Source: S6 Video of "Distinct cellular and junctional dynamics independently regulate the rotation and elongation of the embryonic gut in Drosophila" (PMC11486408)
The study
The authors use genetics, live imaging, organ culture and computer models to study how the hindgut epithelial tube of Drosophila embryos changes shape, and how its cells move and rearrange meanwhile.

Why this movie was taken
It follows individual nuclei in a living embryo whose hindgut epithelium overexpresses wild-type Myo1D (Myosin31DF, a class I myosin), driven by byn-Gal4. Wild-type and E-cad mutant embryos were filmed for comparison in other movies. The grey signal is RedStinger, a nuclear marker expressed in the hindgut epithelium. Green, yellow and blue circles mark nuclei of three central columns, grouped by their line-up along the anterior-posterior axis at 0 min; they are annotations, not fluorescence. Single panel, laser scanning confocal, embryo mounted dorsal side up from late stage 12, anterior at top. The z depth was adjusted at each time point to follow the nuclei. One frame every 5 min, with a printed clock from 0 to 60 min. No scale bar in the frames.

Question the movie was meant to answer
How do the marked nuclei change position relative to one another over the hour when Myo1D is overexpressed?

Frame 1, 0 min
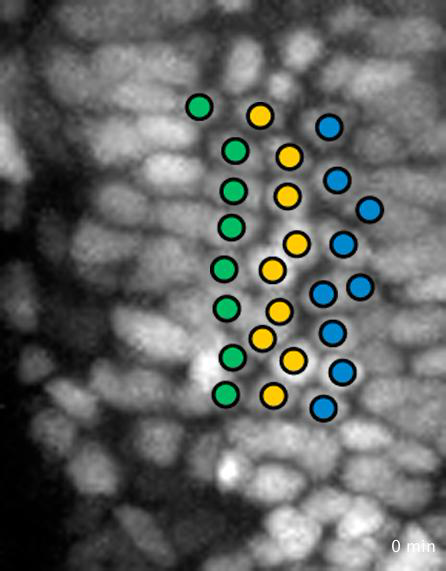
The embryonic hindgut is a tube of epithelial cells joined by E-cadherin junctions, with apical surfaces facing the lumen. In wild-type embryos it begins as a bilaterally symmetric hook, then twists about 90 degrees so the hook points right. Earlier work linked this twist to cells with intrinsically left-right skewed shapes: each dorsal cell slides leftward relative to the neighbour just posterior to it, mostly without exchanging junctions (PMC5997448). Myo1D, an actin-based motor, sets the normal, dextral handedness; in its mutant the hindgut usually twists the opposite way and the dorsal cells slide rightward. Here byn-Gal4 adds Myo1D to a gut that presumably already makes it, testing whether extra motor alters the direction or extent of sliding.

At 0 min the epithelium gives the reference state: 26 marked nuclei form three columns running almost straight anterior-posterior. The first is nearly straight apart from its displaced anterior nucleus; the other two zigzag, as expected of staggered epithelial packing. Many flanking nuclei are elongated across the gut axis, probably because columnar cells of the curved side walls lie lengthwise in this optical section, while the central dorsal cells are viewed more end-on. RedStinger reports nuclei, not junctions, so sliding must be inferred from left-right shifts between successive cells of a column, which would tilt its anterior end leftward. One frame cannot show whether movement has begun.

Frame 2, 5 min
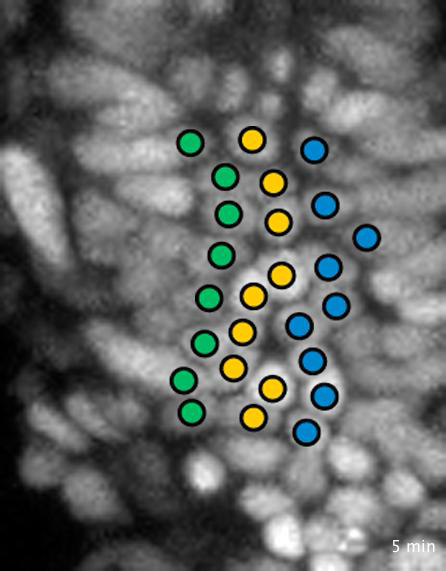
Most of this first 5-minute movement is probably the gut shifting as a unit. All 26 marked nuclei move posteriorly and leftward by broadly similar amounts, and nearly all keep their neighbours. Gut movement, embryo drift and z adjustment could each contribute to that shared shift, so it says little about Myo1D.

On top of it, the epithelium deforms unevenly. Posterior nuclei of the first and middle columns move farther toward the embryo's left than anterior ones, so these columns now lean by about 4-5 degrees, posterior end leftward. Anterior cells have thus shifted rightward relative to their posterior neighbours, opposite to the leftward sliding known from the wild-type dorsal wall. The third column shifts more evenly. The two most posterior cells of the first column move farthest and draw away from the middle column, widening the posterior end of the group. Rigid rotation should also have offset the columns lengthwise, and that is not clear here. Bending or a changing view of the curved wall fits better. One interval cannot separate these; dextral sliding would need the lean to reverse and then keep growing with anterior ends leftward.

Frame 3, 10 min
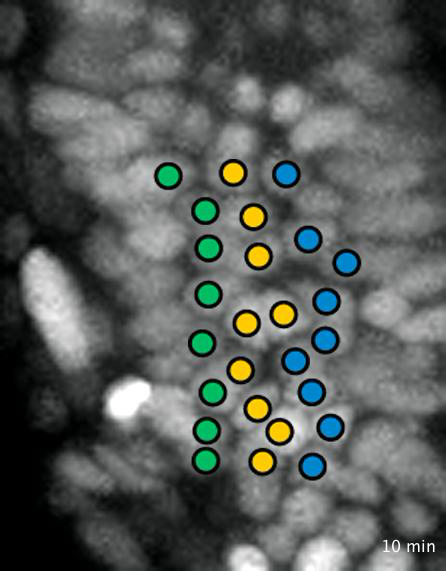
The columns swing to an anterior-left lean, the direction expected of dextral sliding. Anterior cells move toward the embryo's left while posterior cells of the first and middle columns move right, so the mean column lean changes by about 8 degrees and passes a few degrees beyond its 0 min orientation. Whether this is sliding is open. The left side also advances farther posteriorly: in the posterior half, first-column nuclei move most, the middle column somewhat less and the third least. A counterclockwise turn of the whole patch, by about 7 degrees, produces both changes and could explain much of this interval.

The leftward posterior lean I noted at 5 min has reversed, so it was not the start of a steady tilt that way. Part of the present swing may simply undo it, by bending or refocusing on the curved wall.

Neighbours are largely kept. In the middle column, the fourth and fifth nuclei now lie almost side by side, suggesting local rearrangement. The very bright compact body left of the epithelium could be a dying cell's nucleus or engulfed debris.

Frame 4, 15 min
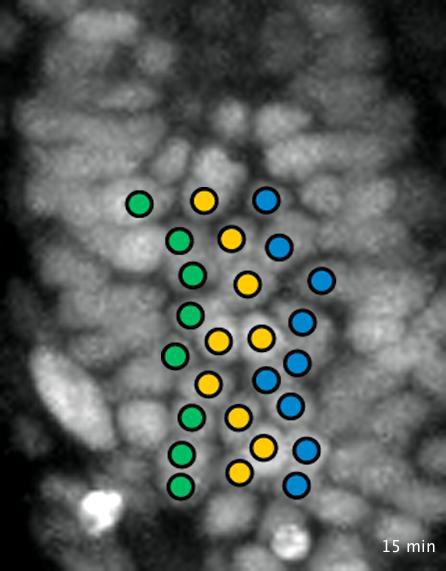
Most of this movement is again shared: all 26 marked nuclei shift posteriorly and toward the embryo's left, so drift or whole-gut movement dominates. Anterior and posterior ends shift left about equally, so the columns keep the slight anterior-left lean gained by 10 min and leftward sliding makes little visible progress.

Beneath the shared shift, the posterior half of the first column advances farther than the middle column beside it. A rigid turn cannot explain that new lengthwise offset, but it is not left-right sliding between successive cells either. The third column does not continue the gradient: it lags near its anterior end but outpaces the middle column posteriorly. Uneven local deformation fits better than uniform shear.

Neighbours are also loosening locally. The fifth and sixth first-column cells separate while the sixth middle-column cell shifts toward their gap, perhaps beginning to intercalate. The paired fourth and fifth middle-column nuclei stay side by side, so their rearrangement persists. The bright body and large elongated nucleus on the left, if correctly matched, travel posteriorly much faster than the epithelium, suggesting they lie outside it. None of this yet isolates an effect of extra Myo1D.

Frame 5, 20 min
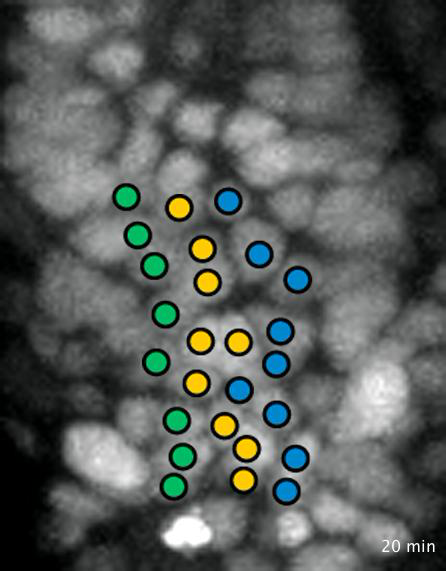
Anterior cells now shift clearly leftward relative to their posterior neighbours, the motion expected of dextral sliding. They swing much farther toward the embryo's left than posterior ones in all three columns, so the mean lean roughly doubles to about 10 degrees and the columns slant from anterior-left to posterior-right. It extends the lean begun at 10 min rather than starting a new pattern. A rigid turn that way would carry the left side posteriorly, yet the anterior first-column nuclei move slightly anteriorly, while the third column moves posteriorly on average. Tissue shear therefore fits better than a turn here, although a changing view of the curved wall remains possible.

Some neighbours do rearrange: the sixth third-column cell draws away from its own column and settles close to middle-column nuclei, probably intercalating. The intercalation I suggested at 15 min did not advance, as the sixth middle-column cell now lies farther from the first-column gap, which persists. The fourth and fifth middle-column nuclei remain paired.

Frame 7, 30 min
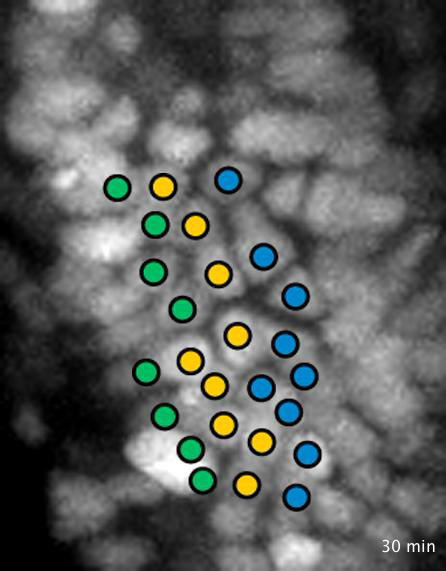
The columns keep leaning farther anterior-left, though with a partial recoil. By 25 min anterior cells swing left and posterior ones right, taking the mean lean to about 14 degrees; by 30 min it eases to about 12, still beyond its 20 min value. Leftward displacement of anterior cells relative to posterior neighbours is therefore largely kept. In the first step the first column also advances most, the middle less and the third least, so a counterclockwise turn of about 4 degrees could explain that gain. The first-column cells then retreat anteriorly, erasing this lead, while the lean mostly stays. Elastic recoil, gut movement or refocusing could cause that retreat.

Local neighbour changes continue. The fourth and fifth middle-column cells, until now paired, separate: the left one drops posteriorly and nearly lines up behind the fourth first-column cell, as the gap to the fifth widens. It is probably intercalating there. The older first-column gap narrows. I called the sixth third-column cell's shift intercalation; it has moved partly back toward its own column, so that was premature. The large bright nucleus approaches the gut and now overlaps its posterior first-column cells, supporting a separate origin.

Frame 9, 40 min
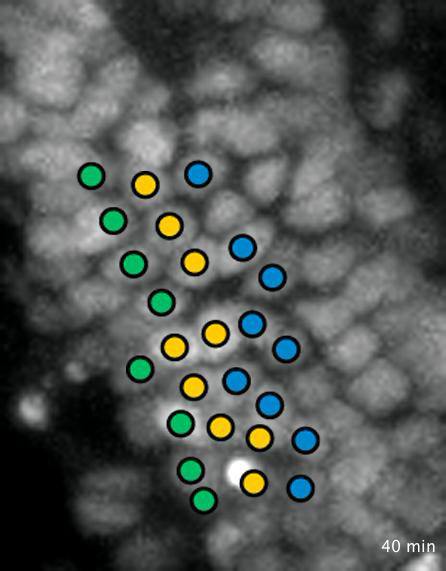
The anterior-left lean grows again, from about 12 to 17 degrees, mostly in the second half of the interval. Anterior cells swing left as the posterior end barely shifts, so leftward displacement between successive cells continues, in steps rather than smoothly. The first column also regains its posterior lead over the third. Third-column cells in the middle of the patch first move anteriorly while the posterior first-column cells hold their lengthwise position; the last three first-column cells then move sharply posteriorly, with the middle column intermediate. A counterclockwise turn of roughly 5 degrees accounts for most of the added lean but only about half of the posterior offset, so sliding is not separated from turning here. The late jump coincides with the large bright nucleus leaving view, so refocusing may contribute.

Neighbour changes continue. The first-column gap reopens between the fifth and sixth cells, and the sixth middle-column cell approaches it, reviving the possible intercalation. The fourth and fifth middle-column cells draw closer again, so the separation I noted at 30 min was less lasting than I suggested. Whether extra Myo1D drives any of this needs the wild-type comparison.

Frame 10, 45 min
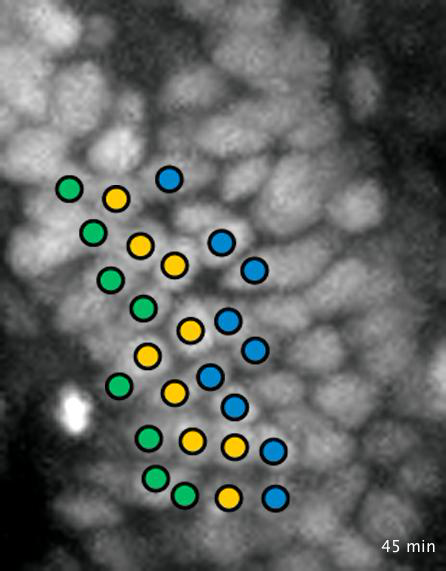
The leftward slide pauses here: anterior and posterior cells shift left by similar amounts, and the columns keep their lean of about 17 degrees. All 26 marked cells move toward the embryo's left, probably mostly through whole-gut movement or drift. Beneath that, the first and middle columns advance posteriorly on average while the third barely does. The counterclockwise turn I invoked at 40 min cannot explain this, because the columns did not tilt further; local lengthwise shear or refocusing on the curved wall could. This is a different motion from the left-right sliding of successive cells.

The shear isn't uniform. The last first-column cell retreats as its middle- and third-column neighbours advance, erasing the posterior lead there, so part of the late jump at 40 min was transient.

The fifth middle-column cell now lies directly behind the fourth first-column cell, parting again from its former partner as the gap to the fifth first-column cell widens. This strengthens the intercalation suggested at 30 min. The sixth middle-column cell instead falls farther from its narrowing first-column gap, weakening that candidate. Contact exchange remains unproven without labelled junctions.

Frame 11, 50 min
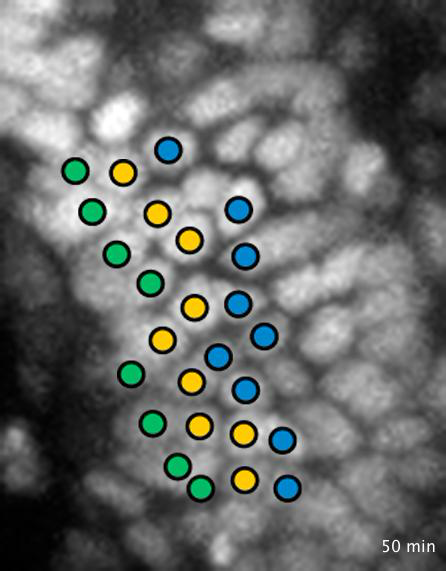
The whole marked epithelium reverses course, with all 26 cells moving anteriorly and most toward the embryo's right. The bright compact body on the left also drops out of the section, so gut movement, drift and refocusing probably dominate. The columns nevertheless keep their anterior-left lean of about 17 degrees, so the displacement already gained between successive cells survives this shift. Anterior cells travel roughly twice as far as posterior ones, lengthening the patch slightly. That could be real axial extension or a changed view of the curved wall.

Lengthwise shear between columns doesn't continue coherently. The first column lags the third anteriorly, but its third and fourth cells outrun their third-column neighbours, undoing part of their posterior lead. The last first-column cell lags the middle column again, partly restoring its lead.

The second to fourth third-column cells fall nearly into single file as the third moves left and the second right, a local rearrangement that would narrow and lengthen that stretch. The gap between the fourth and fifth first-column cells widens further; the fifth middle-column cell edges slightly back toward its former partner but stays beside that gap, so its intercalation remains possible.

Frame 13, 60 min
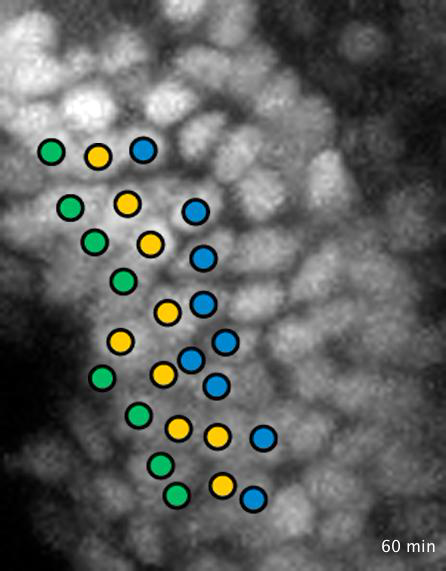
By the end of the hour the columns hold the anterior-left lean they gained, about 18 degrees from their starting line, and the further slide is small. Anterior cells swing left to about 20 degrees of lean by 55 min as posterior first-column cells advance ahead of the third column; by 60 min the first column has retreated anteriorly and the lean eases. Small turns in opposite directions explain much of this to-and-fro, and the three posterior ends finish nearly level.

All 26 cells move left overall, the third column most, so the patch narrows, especially anteriorly, as it lengthens slightly. This could be convergent extension or a curved wall rolling through the focal plane.

Neighbour changes hold better. The second to fourth third-column cells remain in single file. The fifth middle-column cell again lies behind the fourth first-column cell, near the line between it and the fifth, and the gap there stays wide, strengthening its probable intercalation. A few cells probably exchange neighbours while most keep theirs, but extra Myo1D's contribution still needs the wild-type comparison.

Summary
The hindgut epithelium is a tube of E-cadherin-joined cells. In earlier work it twisted as each dorsal wild-type cell slid leftward relative to its posterior neighbour, mostly keeping its junctions; in Myo1D mutants cells slid rightward (PMC5997448).

The 26 marked cells begin in three almost straight anterior-posterior columns (0 min). After a brief opposite lean at 5 min, all three tilt with their anterior ends leftward: on average about 4 degrees at 10 min, 10 at 20, 12 at 30 and 17 at 40, then 17–20 to 60 min. Small recoils and whole-patch shifts, from gut movement, drift or refocusing, overlie this trend. Lengthwise offsets between columns go back and forth and are not the axis on which sliding acts.

Tilting without an equal turn of the line across the columns, which favours shear, is clearest at 20 and 30 min, but that line fluctuates: it had turned almost as far as the columns at 25 min and fully by 45. Over the hour, rotation plus stretch describes the average deformation. Along its tilted axis the patch lengthens by roughly a quarter and narrows by a fifth. A few cells shift between columns, but most keep their order.

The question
Anterior nuclei move left relative to their posterior neighbours, by about a third of a cell spacing per neighbouring pair over the hour (19 of 23 pairs). The columns tilt about 15–18 degrees between 0 and 60 min, nearly all by 40 min. Frames at 0, 10, 20 and 40 min show it best. This is the normal, dextral direction of sliding, and it is coherent rather than a mixing of cells. The first column's posterior gain on the third, about half a cell spacing, disappears when measured along the tilted axis.

The authors' wild-type tracking movie shows much the same: about 15 degrees of tilt and a similar displacement per pair. In the E-cad mutant the columns swing both ways and end only about 5 degrees over, with no clear net displacement. So in these single embryos extra Myo1D neither reverses nor obviously enhances sliding. Small effects would need more embryos. Nuclear positions in one plane also cannot separate sliding from a leftward lean of the whole tube, which the membrane-labelled Myo1D embryo also shows by 45–60 min and which sliding itself could produce.

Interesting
1. The patch lengthens and narrows with little change in area, and second-to-fourth third-column cells form single file. This suggests convergent extension alongside twisting. The wild-type patch also lengthens and narrows and the E-cad mutant patch still lengthens, so extension probably does not depend on extra Myo1D or on the leftward tilt. Moderate confidence; a rolling curved wall could mimic it. Test with membrane-labelled, three-dimensional tracking on the unrolled tube surface.

2. The fifth middle-column cell ends between the fourth and fifth first-column cells, whose separation more than doubles. It probably intercalated. In wild type such exchanges involved about 9% of cells in 30 min, without left-right bias, and were credited with elongation rather than twist (PMC5997448). Moderate confidence for position, low for contact exchange. Test by imaging E-cadherin-GFP with RedStinger and comparing exchange rates with and without extra Myo1D.

3. The first column starts with several flanking nuclei on its left, but its middle lies near the epithelium's visible left edge by 60 min. Dorsal cells may be carried leftward as the tube rolls about its axis, the direction expected of the normal twist. Low confidence, because focus changed. Test by reconstructing cross-sections from full z-stacks, using the body wall as a fixed reference.

